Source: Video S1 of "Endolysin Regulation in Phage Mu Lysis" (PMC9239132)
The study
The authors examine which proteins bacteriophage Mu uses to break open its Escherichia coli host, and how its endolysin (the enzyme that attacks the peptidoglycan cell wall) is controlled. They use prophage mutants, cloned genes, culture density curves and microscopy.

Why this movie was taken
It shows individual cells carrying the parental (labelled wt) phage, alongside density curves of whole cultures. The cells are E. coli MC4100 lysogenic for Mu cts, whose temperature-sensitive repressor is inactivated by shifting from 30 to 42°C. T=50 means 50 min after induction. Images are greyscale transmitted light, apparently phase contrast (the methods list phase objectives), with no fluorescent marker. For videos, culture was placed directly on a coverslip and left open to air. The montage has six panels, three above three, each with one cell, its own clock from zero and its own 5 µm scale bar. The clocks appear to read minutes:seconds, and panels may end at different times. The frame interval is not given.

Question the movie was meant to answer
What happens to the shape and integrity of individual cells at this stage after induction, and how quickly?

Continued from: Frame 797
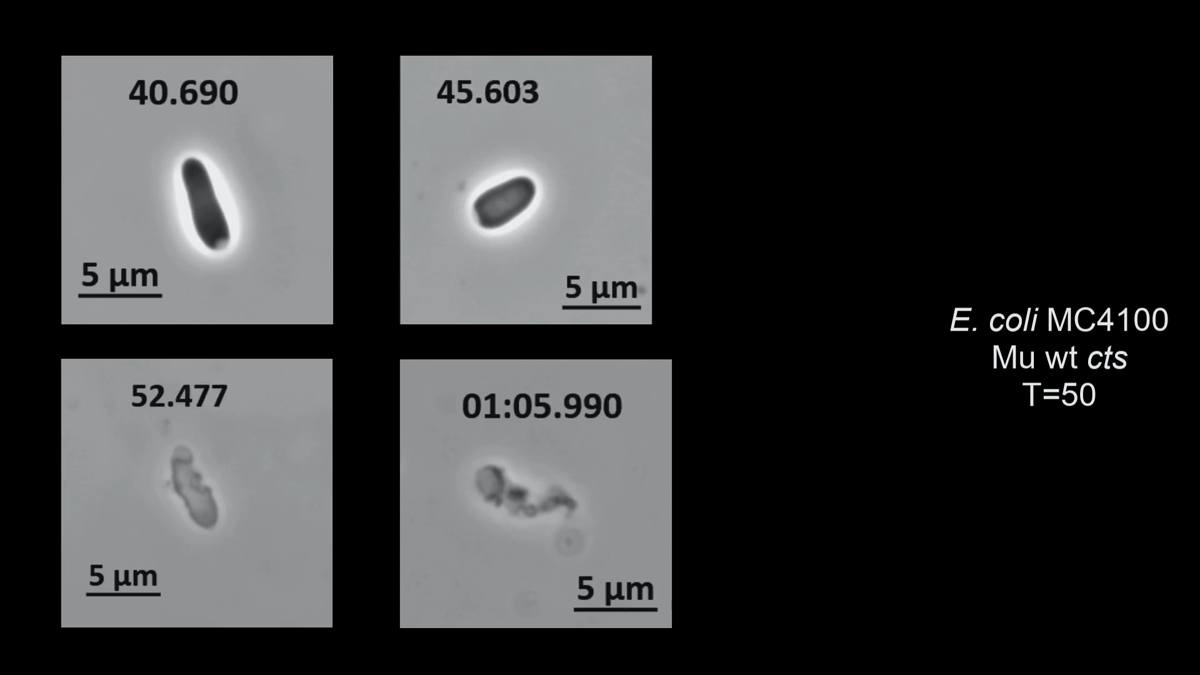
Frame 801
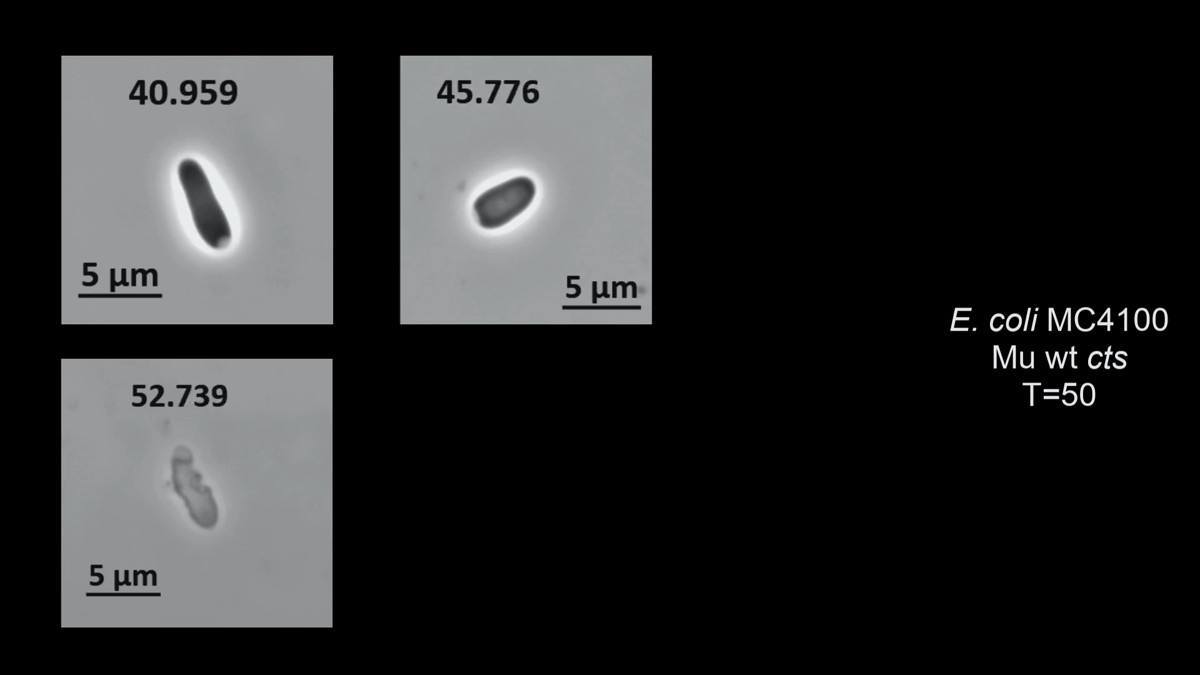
None of the three cells still being followed visibly changes over these 0.2 to 0.3 s. The upper left and upper middle cells remain phase-dark, so their inner membranes still hold the cytoplasm and their walls still carry load, although the upper middle cell is now a short, stout rod. The upper left cell keeps its polar notch without bursting.

The lower left ghost keeps its rod length and polar cap, and its flank is still ragged and indented, so folding of the emptied envelope is too slow to see in a fraction of a second.

The lower middle remnant did not dissolve: its recording ends. It was last seen as a lumpy chain with its polar body still present, so the loss of cytoplasm in about a second was followed by tens of seconds of incomplete envelope breakdown. Opening the cell therefore does not require the whole envelope to be dismantled.

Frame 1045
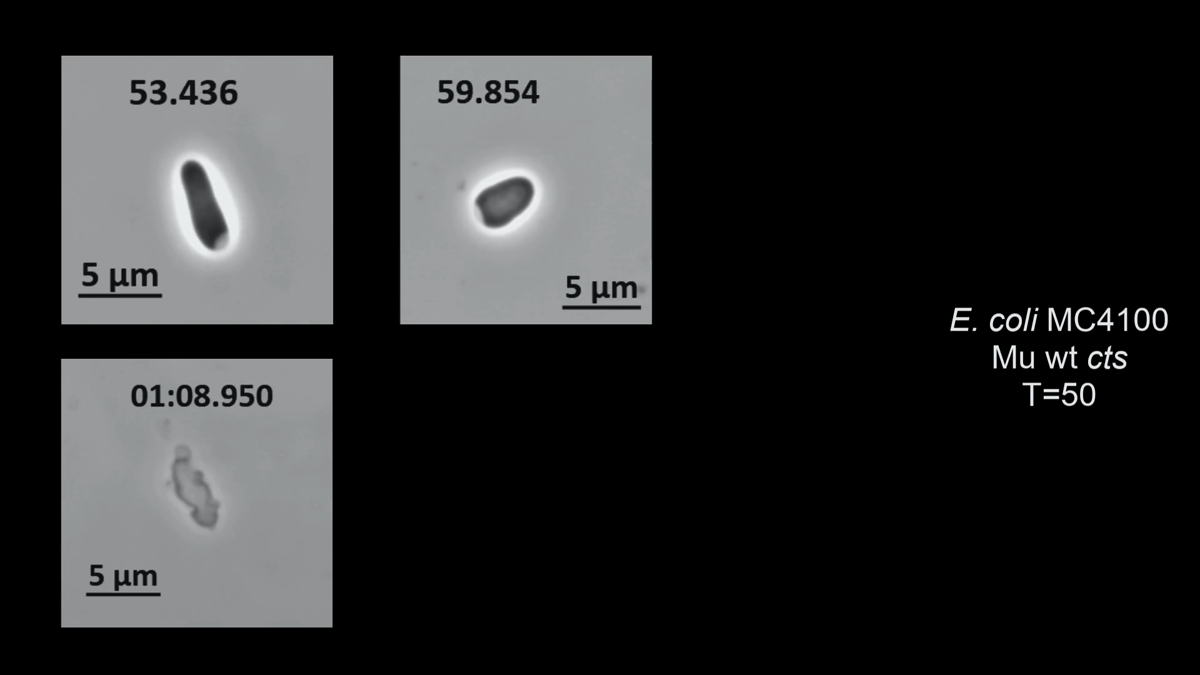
The upper middle cell goes on losing its rod shape while still holding its dense cytoplasm. Over about 14 s it shortens by another 0.3 µm, to about 3.7 µm, and widens by nearly 0.2 µm, and the pale bay at its indented pole deepens. This is slightly faster than before, so the wall is probably weakening progressively as gp22 works. The inner membrane has probably pulled back from that pole, as proposed for the capped cells. Drying should shrink the cytoplasm, whereas this body widens enough that its estimated volume rises slightly. The upper left cell shortens much less, by about 0.1 µm, and its polar notch enlarges only slightly over 12 s. Neither cell lyses, so both inner membranes still hold.

The lower left ghost slowly crumples over 16 s: its sides become more indented, a waist sets off a lobe at the end away from the cap, and the cap itself looks smaller. Its remaining wall therefore no longer holds a smooth rod, probably through continued gp22 cutting and membrane folding after turgor was lost.

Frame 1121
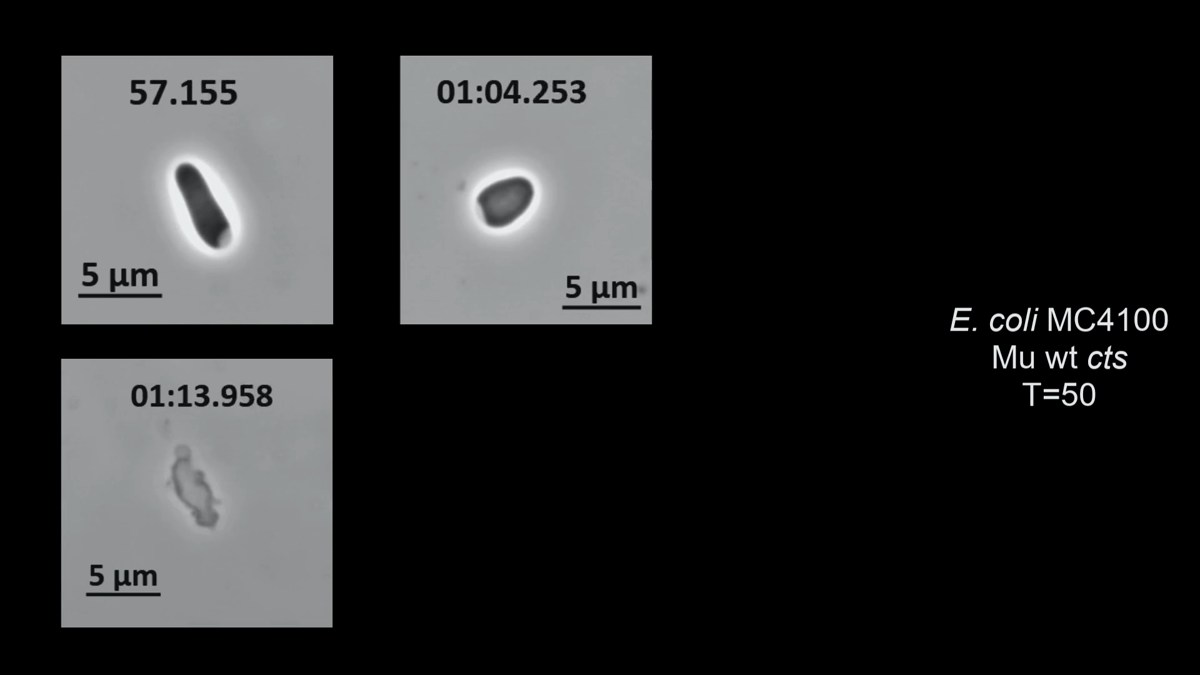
The upper middle cell is deforming faster than at any earlier time, although it has not lysed: in about 4 s it shortens by roughly another 0.15 µm and widens by a similar amount, to a stubby, egg-shaped body with a pale bay at its indented pole. Its cytoplasm stays phase-dark, so its inner membrane still holds, but the wall is yielding at an increasing rate, probably as gp22 cuts accumulate. The upper left cell also stays phase-dark, and its pale polar compartment keeps its size and sharp edge as the cell swings by a few degrees, so it is stable rather than in the middle of a burst.

The lower left ghost changes slightly over 5 s: its lobe away from the cap looks a little narrower and its flanks carry small, thin projections, while the cap remains. These are probably loose envelope edges folding outward as the weakened wall stops supporting them, though a slight roll could also expose them. More than 30 s after emptying, the envelope is still in one piece.

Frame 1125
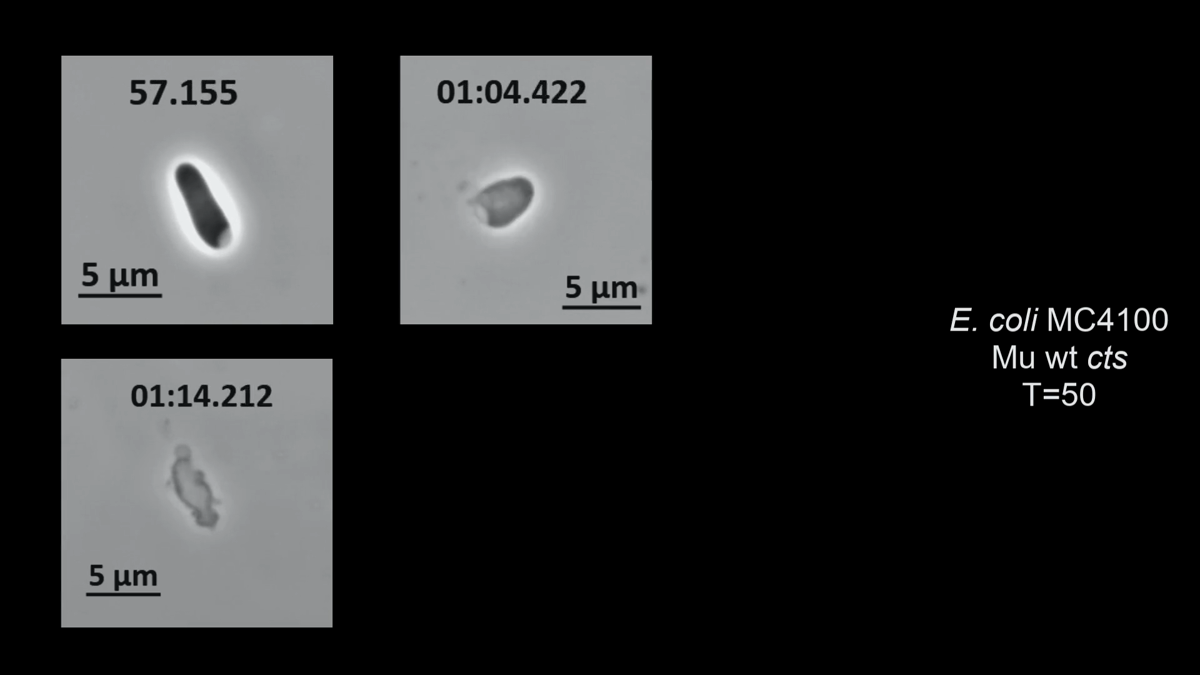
The upper middle cell is lysing, and this frame catches it partly emptied. Within 0.17 s its phase-dark cytoplasm turns mid-grey and the surrounding halo weakens, so dense contents are escaping and both the inner membrane and outer envelope must be open. A small projection has appeared at one corner of the indented pole, and the body is palest near it, which probably marks the breach. The projection could be escaping cytoplasm or everted membrane.

The bay at that pole now shows a thin outer rim, which supports a pale compartment beneath the envelope rather than a simple dent. As in the lower left and lower right cells, the opening lies beside this compartment. The rest of the blunt outline holds, so the remaining wall probably still acts as a scaffold. The burst ends a period of accelerating shortening and widening, so in this cell visible wall yielding did precede rupture.

The lower left ghost is unchanged. The upper left cell's image and clock simply repeat here, so it tells us nothing new.

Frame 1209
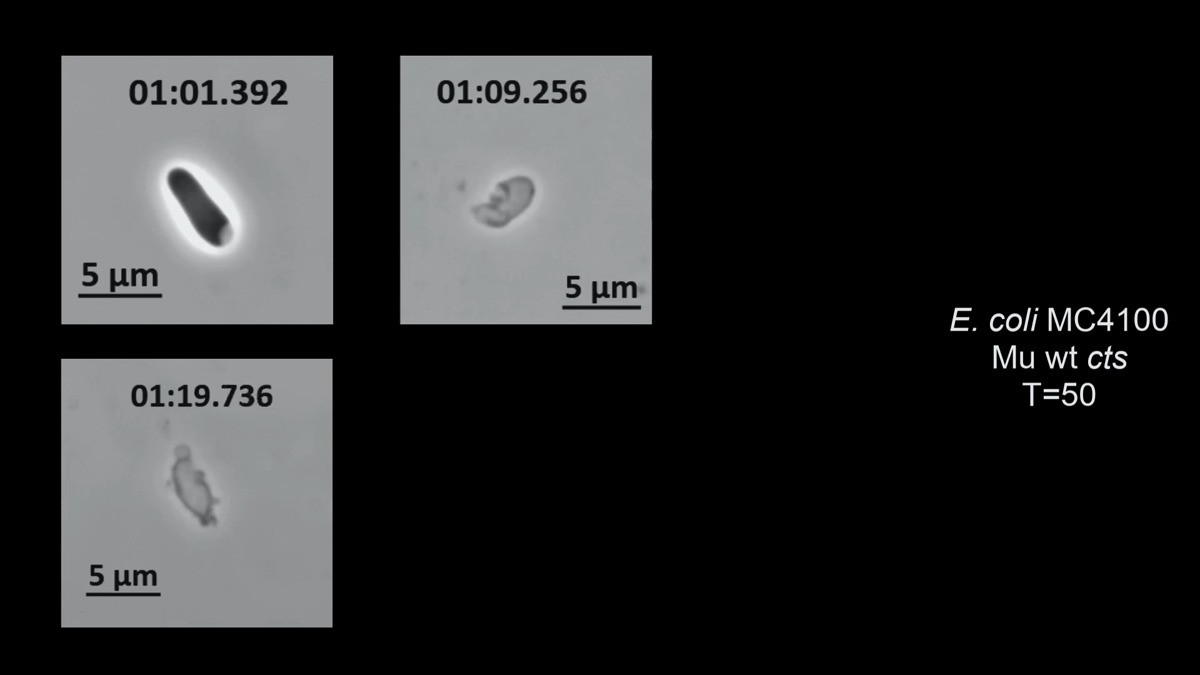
The upper middle cell finishes emptying and its envelope then starts to come apart. Most of its remaining density is gone within about 0.7 s. Over the next 4 s the pale bay at its indented pole opens into a ragged cleft that cuts into the body, leaving a hook-like flap along one side. The rounded opposite end keeps its outline, so some wall there probably still acts as a scaffold. As in the lower middle cell, release of cytoplasm is fast and tearing of the envelope slower, probably because weakened wall and membrane recoil and fold while gp22 keeps cutting.

The upper left cell is still phase-dark after 61 s, and its polar compartment keeps its sharp edge as the cell swings, so its inner membrane still holds.

The lobe at the far end of the lower left ghost shrivels into a small, dark, ragged knot over 5.5 s, while its cap and main body persist. The wall that had kept that end rounded has probably given way, and the slack envelope there is packing together.

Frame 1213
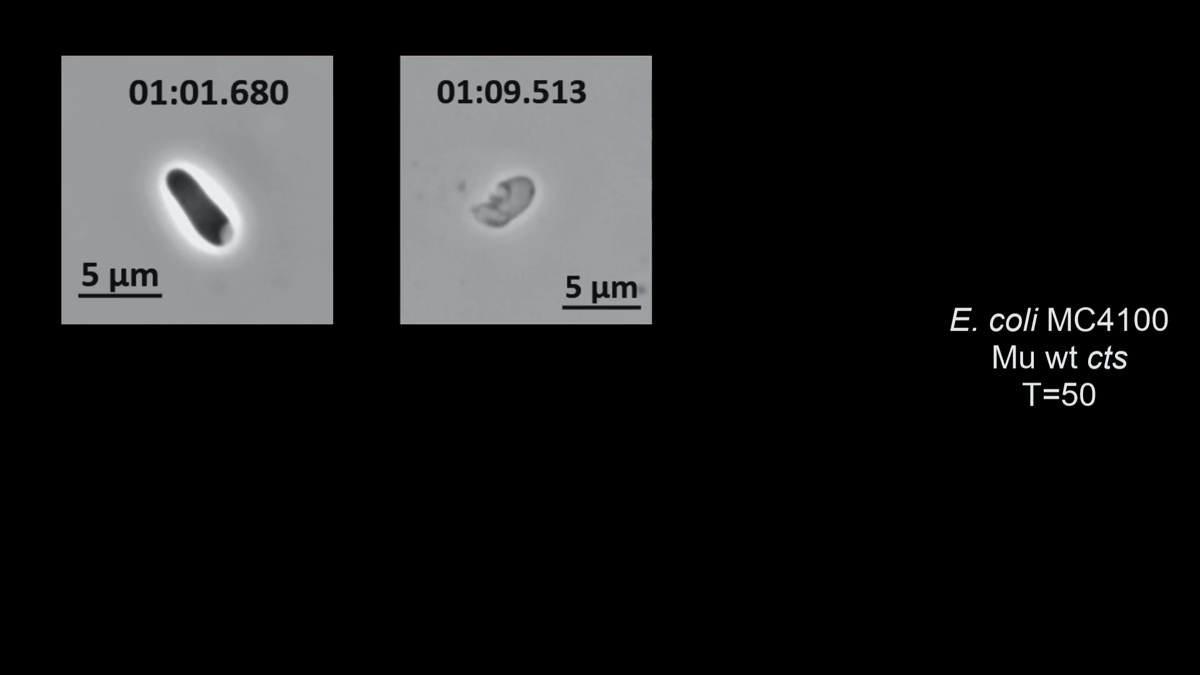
Neither cell still being followed visibly changes over this 0.26 to 0.29 s. The upper left cell stays phase-dark with its sharply bounded polar compartment, so its inner membrane still holds the cytoplasm and its wall still bears turgor. It is now the only one of the six that has not lysed. Because each clock starts at an arbitrary moment near 50 min, its longer recording does not by itself measure how much lysis time varies between cells.

The upper middle ghost keeps its ragged cleft, hook-like flap and rounded far end, so its envelope is not tearing measurably on this timescale, in contrast to the fraction of a second in which it emptied.

The lower left ghost did not dissolve: its recording ends. It was last seen about 40 s after emptying as a crumpled but connected envelope with its polar cap still attached. As in the lower middle cell, release of the cytoplasm did not require complete dismantling of the envelope.

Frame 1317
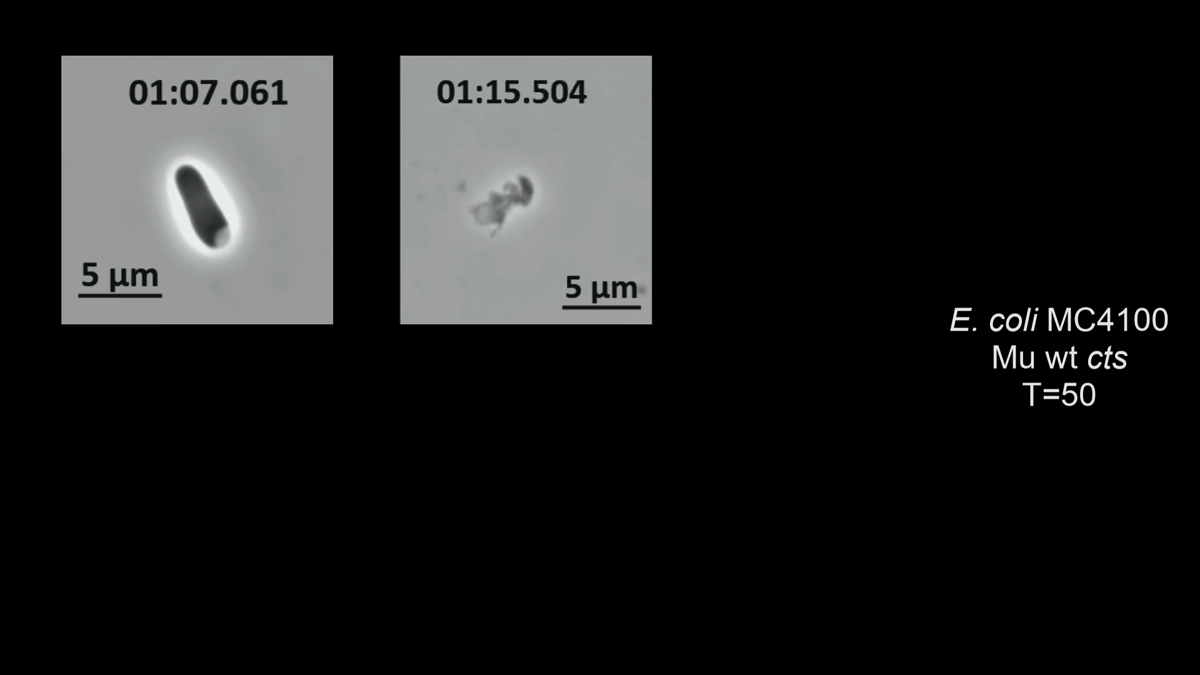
The upper middle ghost loses what remained of its cell shape over 6 s. The cleft deepens through the body during the first 3 s, then the rounded far end curls in on itself and shrinks to a small, darker clump, joined by a narrow bridge to a pale, ragged piece with a thin strand hanging from it. The wall that seemed to support that end has therefore given way, probably because gp22 keeps cutting it while the slack membranes fold and pack together. The darkening fits folded envelope piling up, not cytoplasm returning. This ghost collapses about 11 s after emptying, sooner than the lower left ghost, which was still connected and elongated at about 40 s, so the amount of intact wall left at lysis probably differs between cells.

The upper left cell stays phase-dark and its polar compartment keeps its sharp edge, so its inner membrane still holds at 67 s. Its dense body is now shortening faster than before, by about 0.15 µm in 5 s with slight widening, so its wall may be starting to yield as well.

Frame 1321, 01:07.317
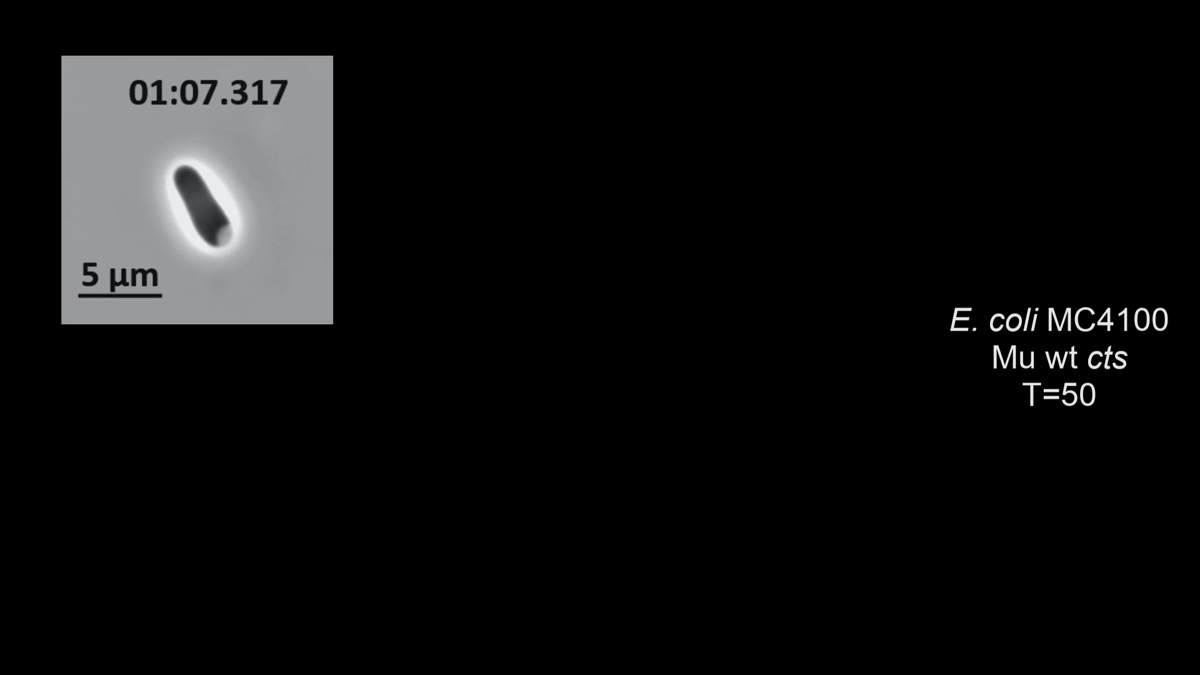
The one cell still being followed, the upper left one, does not visibly change over this 0.26 s. Its cytoplasm stays phase-dark and ends at the same sharp edge against the pale polar compartment, so its inner membrane still holds, and enough peptidoglycan remains to keep the rod outline. At 67 s it has outlasted the other five cells, although each clock starts at an arbitrary moment near 50 min, so this does not show that its lysis programme is slower. It could be close to failing, since the other cells with pale polar compartments gave little visible warning before emptying within about a second.

The upper middle ghost did not dissolve: its recording ends. It was last seen as a folded clump joined to a pale, ragged piece, so even this more thoroughly collapsed envelope was not fully dismantled about 11 s after the cell emptied.

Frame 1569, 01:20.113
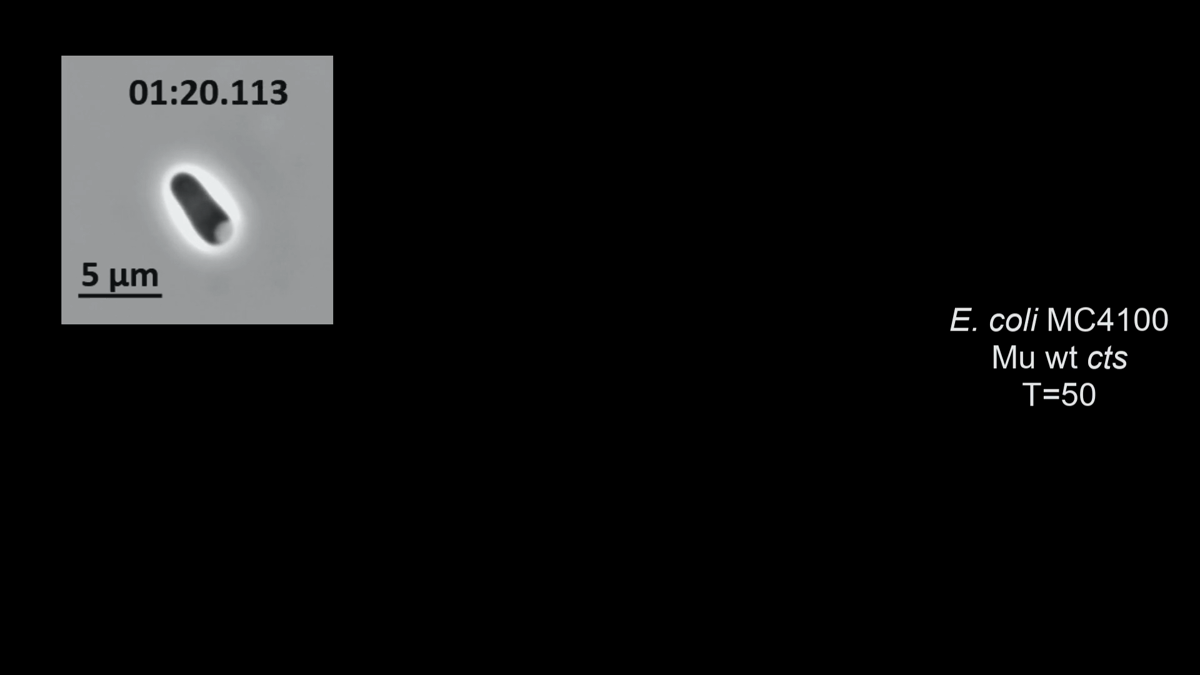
The last cell is still intact, but its wall is visibly yielding. Over about 13 s the dense body shortens by roughly 0.4 µm and widens by about 0.1 µm, while the pale polar compartment becomes larger and rounder. The whole rod, compartment included, shortens by about 0.35 µm, so this is more than the inner membrane drawing back from one pole. gp22 has probably cut enough peptidoglycan for turgor to begin pushing the rod toward a rounder form. The estimated cytoplasmic volume hardly changes, so water loss from the open sample is an unlikely main cause. The changes hold at several angles as the cell swings, so viewing angle alone is also unlikely.

The cytoplasm stays phase-dark and sharply bounded, so its membrane still holds at 80 s. The lower right cell also shortened while its polar compartment grew before it lysed, and the upper middle cell shortened and widened, so this may be envelope weakening ahead of failure. It does not tell us when this cell will burst.

